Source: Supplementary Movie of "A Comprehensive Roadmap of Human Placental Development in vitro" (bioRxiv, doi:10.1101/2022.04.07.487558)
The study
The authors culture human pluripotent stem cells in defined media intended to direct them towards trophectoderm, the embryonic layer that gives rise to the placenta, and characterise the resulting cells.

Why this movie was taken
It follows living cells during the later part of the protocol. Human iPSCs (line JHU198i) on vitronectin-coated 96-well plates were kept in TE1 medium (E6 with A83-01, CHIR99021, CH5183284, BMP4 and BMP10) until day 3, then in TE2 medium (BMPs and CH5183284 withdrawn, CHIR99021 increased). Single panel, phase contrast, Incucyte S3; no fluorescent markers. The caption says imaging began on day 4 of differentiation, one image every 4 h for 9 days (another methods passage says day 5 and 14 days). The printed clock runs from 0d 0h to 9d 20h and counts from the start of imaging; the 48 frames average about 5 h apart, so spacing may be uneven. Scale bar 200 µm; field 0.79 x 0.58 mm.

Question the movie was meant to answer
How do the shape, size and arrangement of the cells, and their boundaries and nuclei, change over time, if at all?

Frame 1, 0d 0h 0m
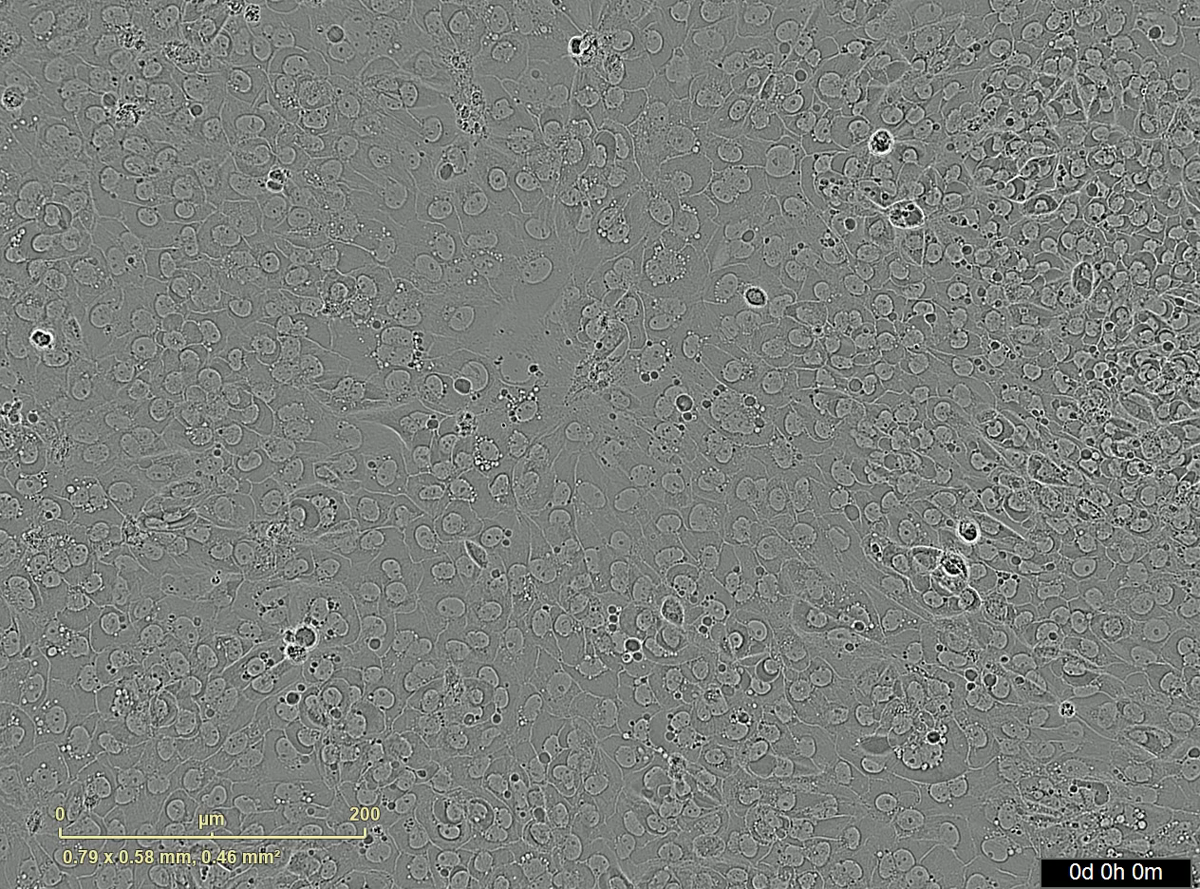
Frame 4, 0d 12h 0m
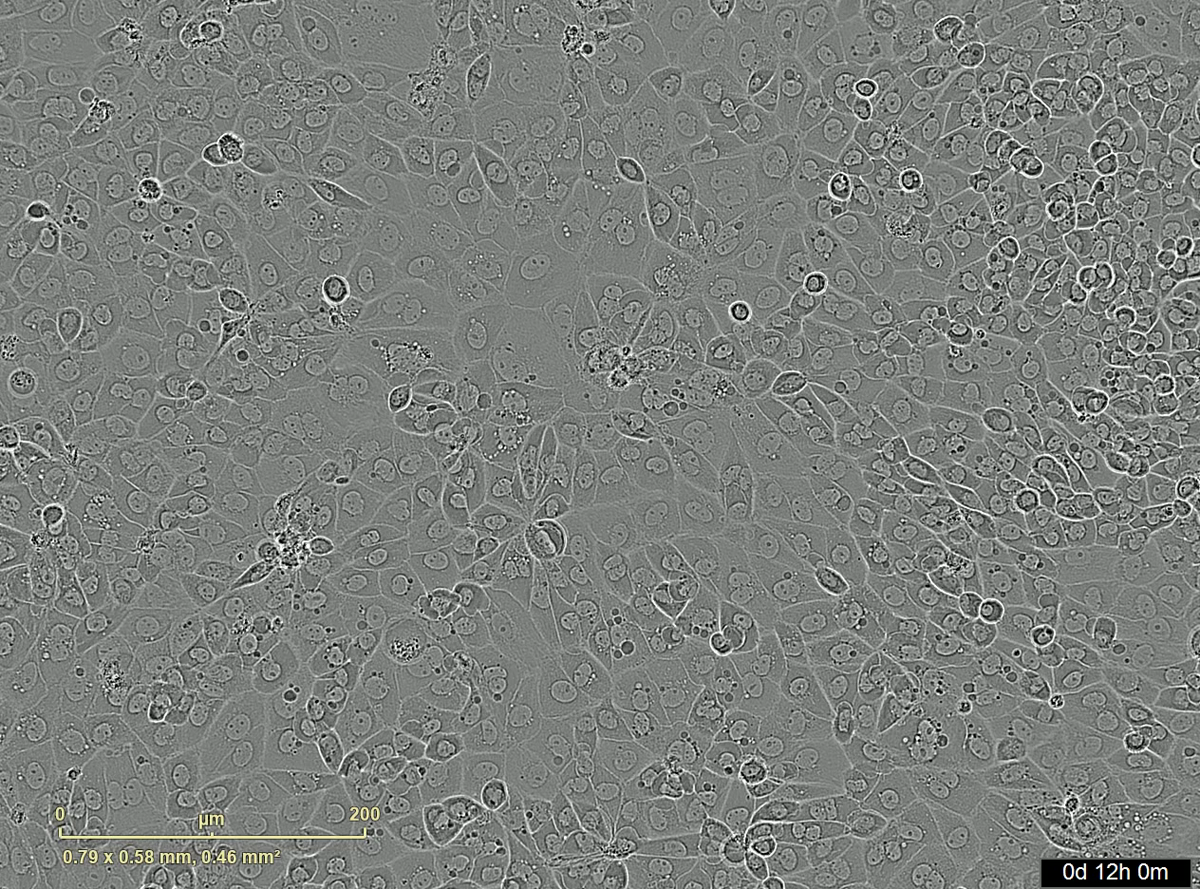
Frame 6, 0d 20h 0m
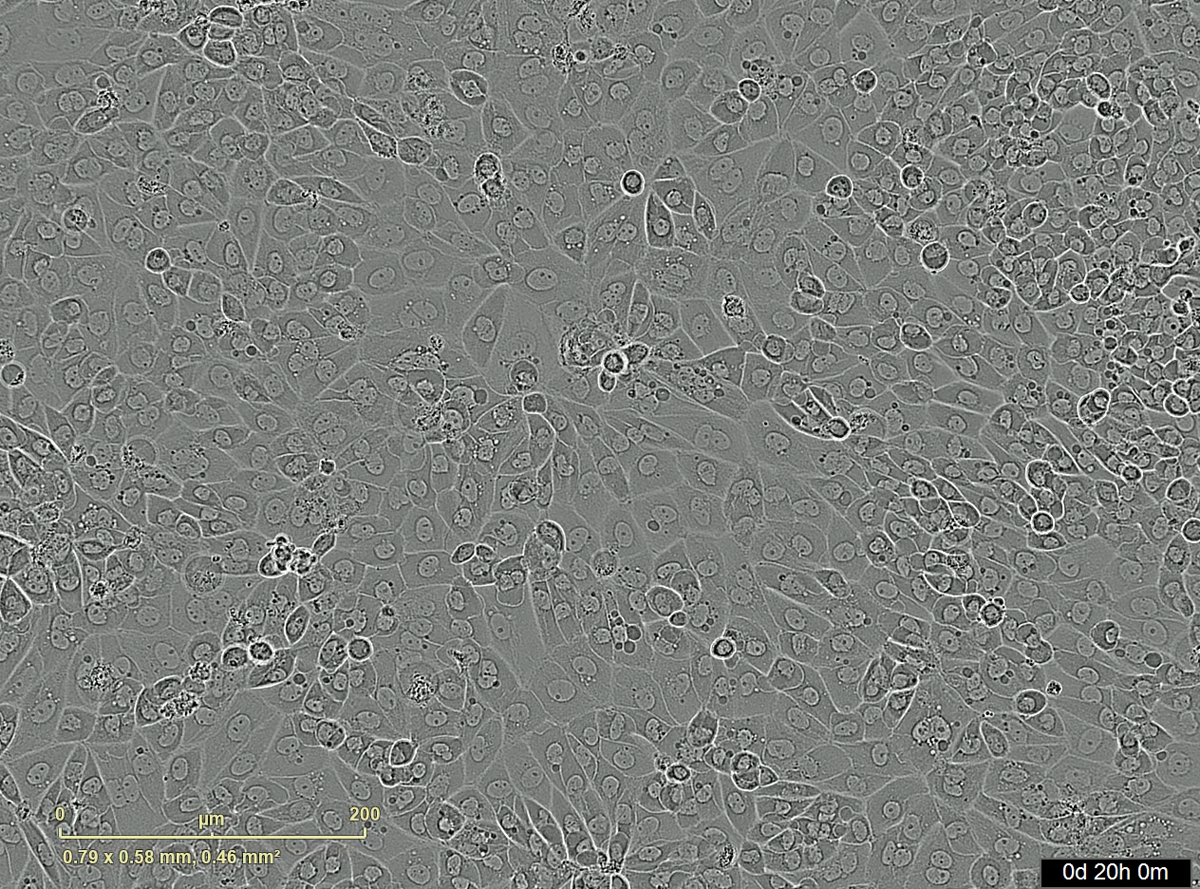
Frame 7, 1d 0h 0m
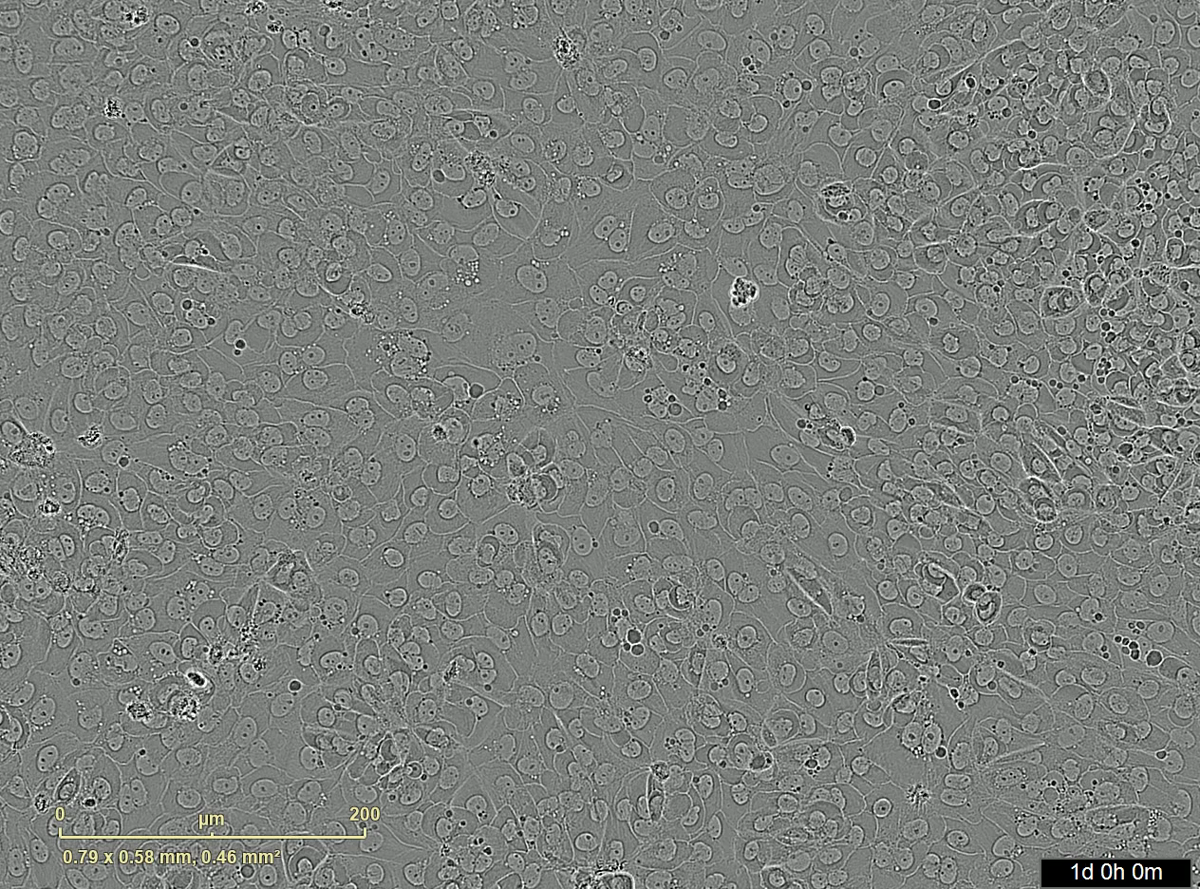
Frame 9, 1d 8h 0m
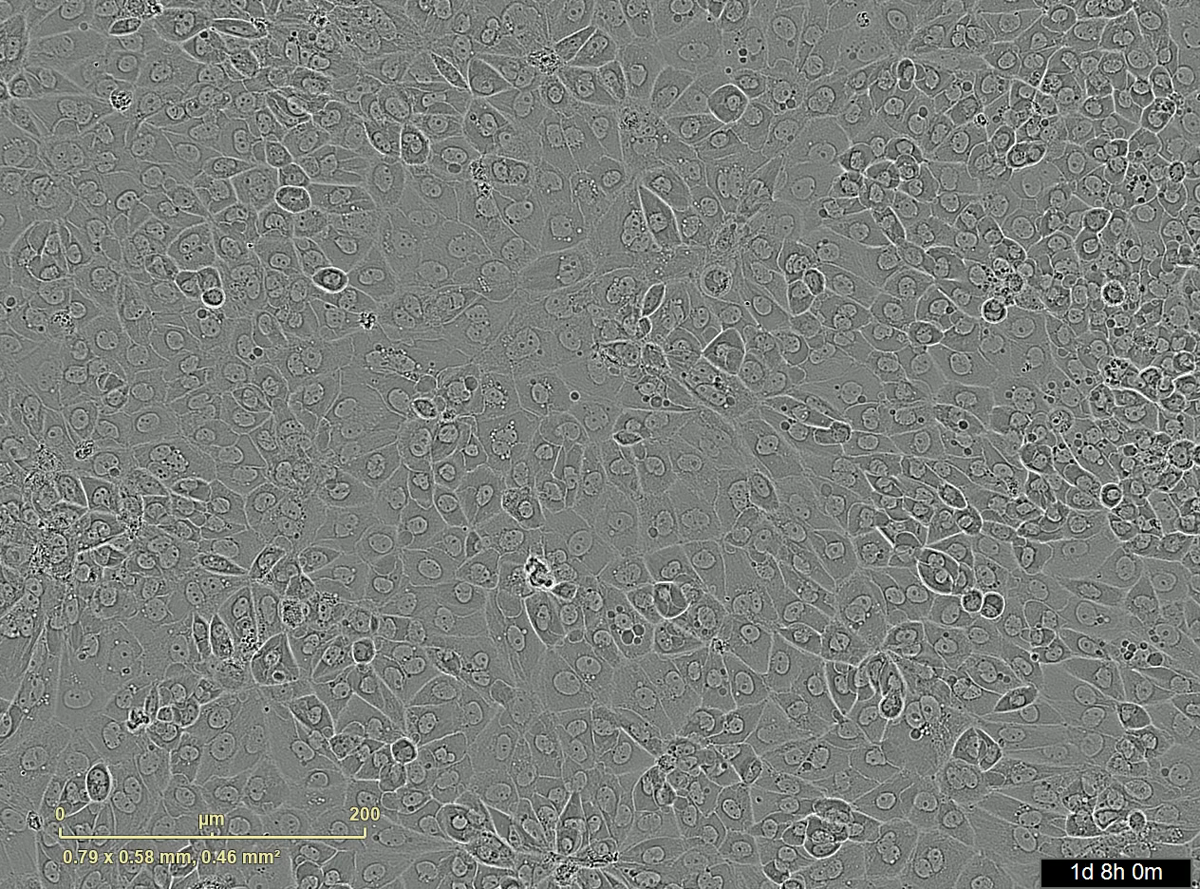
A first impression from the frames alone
The whole epithelium loses its relief repeatedly, near the same clock hour from day 5 onward. Seen: bright-edged, raised polygons and spindles flatten almost together at 1d 0h, 1d 20h, 5d 0h, 6d 0h to 6d 4h, 7d 0h, 8d 0h and 9d 0h. The first frame is equally flat. Nuclei and fine droplets stay sharp, so loss of focus alone is a poor explanation. Inference: a shared cue, most simply medium change, briefly lowers cortical actomyosin tension or strengthens spreading. Alternatives are cooling or handling during feeding, a height change with medium volume or pH, or a circadian rhythm synchronised by feeding. The first interval is about 20 h and the later ones about 24 h, which fits a human schedule better than a free-running clock. If real, morphology scored at one time of day would be misleading.

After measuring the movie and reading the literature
Cell sheet flattens daily, probably when fed
In the one available movie of stem cells turning into placenta-type cells, the sheet abruptly loses its raised, bright-edged look seven times, about once a day, and regains it over the following hours, which fits the protocol's daily medium change, although no feeding times are recorded.

What cannot be tested comes first: there is one field of one well, no feeding log, no shifted-feeding control, no z-stack and no second movie. The cause and mechanism are inferred.

The flattening itself is real. An index of coarse relief relative to fine detail falls at 7 of 7 listed times: clock 1d0h, 1d20h, 5d0h, 6d0h, 7d0h, 8d0h and 9d0h. These are its seven largest falls in 45 steps, and 54 of 56 sub-region readings fall with them. Two other measures agree less well: bright-edge area falls three- to eight-fold in six of seven and hardly at all at 8d0h. Three other steps also show a nearly whole-field fall, but smaller. The first frame is flat as well. In the early cycles the course is a sawtooth, abrupt down and slow up; after the 56 h gap the changes are mostly much smaller.

Is it cells or optics? Blur removes fine detail first, while flat frames keep theirs. Dark droplets barely change while bright peaks become fewer, although the brightest halos dim too. Geometry is more telling. In one patch, taut borders in frame 11 are wavy in frame 12 and taut by frame 14. Tortuosity rises by more than 0.1 in 4 of 7 events, strongly in two, and not in the other three. Mean nuclear radius rises in 7 of 7, the seven largest rises of all steps. Giving the preceding frame the flat frame's contrast spectrum reproduces neither change. A same-nucleus comparison was withdrawn because many pairs were chance matches. I infer real spreading in the early events; for the later ones, a changed meniscus or focal plane may contribute more.

The likeliest trigger is feeding: the protocol prescribes daily medium changes, falls cluster near one hour, and imaging begins flat, as after feeding and loading. The 20 h first interval does not itself favour a human schedule, since a strict 24 h period just fits. Reduced actomyosin tension is plausible but unmeasured; pH, osmolality, washed-out factors, fresh inhibitors and handling cannot be told apart.

The paper uses the movie only for fusion, and the TE-stage phase images opened are single time points without hours since feeding. The nearest work opened describes feed-locked cycles of proinsulin in beta cells. What remains new is this shape change in one trophectoderm culture: a fairly ordinary culture effect, with the practical warning that bright-edged or flat appearance may partly reflect time since feeding. Shifted feeding with sham handling and spent-medium return would test the trigger; z-stacks would test height.

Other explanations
1. Blurring defocus, 5% as sole cause. Blurring frame 11 raises the index (0.24 to 0.31-2.5); flat frames keep their finest bands (0.94-1.08) while coarse bands fall to 0.63-0.93. A shifted focal plane that stays sharp was not simulated.

2. Phase optics changed by meniscus or medium volume after feeding, 20% as main cause, higher for late than early events. Against: dark droplets change little in 7 of 7 (27.9>30.2, 34.0>34.4, 35.6>38.1, 39.0>36.9, 36.9>37.3, 38.7>36.8, 32.2>36.6 grey levels) while bright-peak counts fall 1.8-5 fold; a dead cell keeps a strong halo in frame 12; contrast-matched controls. For it: the ten brightest halos also dim in 6 of 7 events (for example 63.5>48.6), and droplets are slightly paler in some; debris halo was not followed object by object.

3. Circadian rhythm, 5%. Abrupt fall and slow rise speak against a smooth oscillation, but not strictly. The first reader's 20 h then 24 h argument fails: a strict 24.0 h period just fits the 4 h windows.

4. Washing away of rounded cells: contributes to edge area; does not explain wavy borders in attached cells.

5. Handling, cooling or shear without fresh medium: about 20% within the feeding explanation; untested.

6. Display scaling or splicing: mean grey 125.4-125.8 throughout and clocks run on normally.

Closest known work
Nearest opened: PMC10302188. Beta-cell lines respond to each fresh-medium feeding within 1-2 h and drift back as nutrients run down. Same: feed-locked sawtooth of cell state, there with controlled feeding. Differs: proinsulin, not cell shape. Left as new here: a roughly daily whole-field loss of relief in one iPSC-derived trophectoderm culture, with feeding as presumed cause.
PMC8191289 (opened): LPA/S1P contract fibroblasts and medium glucose sets the sensitivity. Same: medium composition alters contraction seen by bright-field. Differs: fibroblasts, added ligand, no feeding cycle.
PMC11506556 (abstract only): low pH and TRPV4 alter alveolar barrier resistance; no feeding rhythm.
PMC6069779 (opened): no match on medium change.
Ten title/abstract searches found no report of this in trophoblast; side remarks in full texts would be missed.

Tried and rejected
Paired-nucleus test (+2.3, 4.1, 4.1, 0.4, 2.9, 0.0, 3.3%) withdrawn: with one frame deliberately displaced, 31-58% as many pairs still form (108 against 187 for frame 7), so many pairs are chance and its p-values are not valid; the unmatched mean replaces it. That mean includes background false positives and reads about 1 px low on synthetic discs, and a change in which nuclei are detected could add to it. Global registration as evidence of plate handling: failed at 6>7 and the gap, uninformative elsewhere. Patch matching suggests larger motion around flat frames, but correlations are only 0.2-0.3, so no motility claim. My earlier statement that late falls are patchy was wrong: 7 or 8 of 8 sub-regions fall each time.

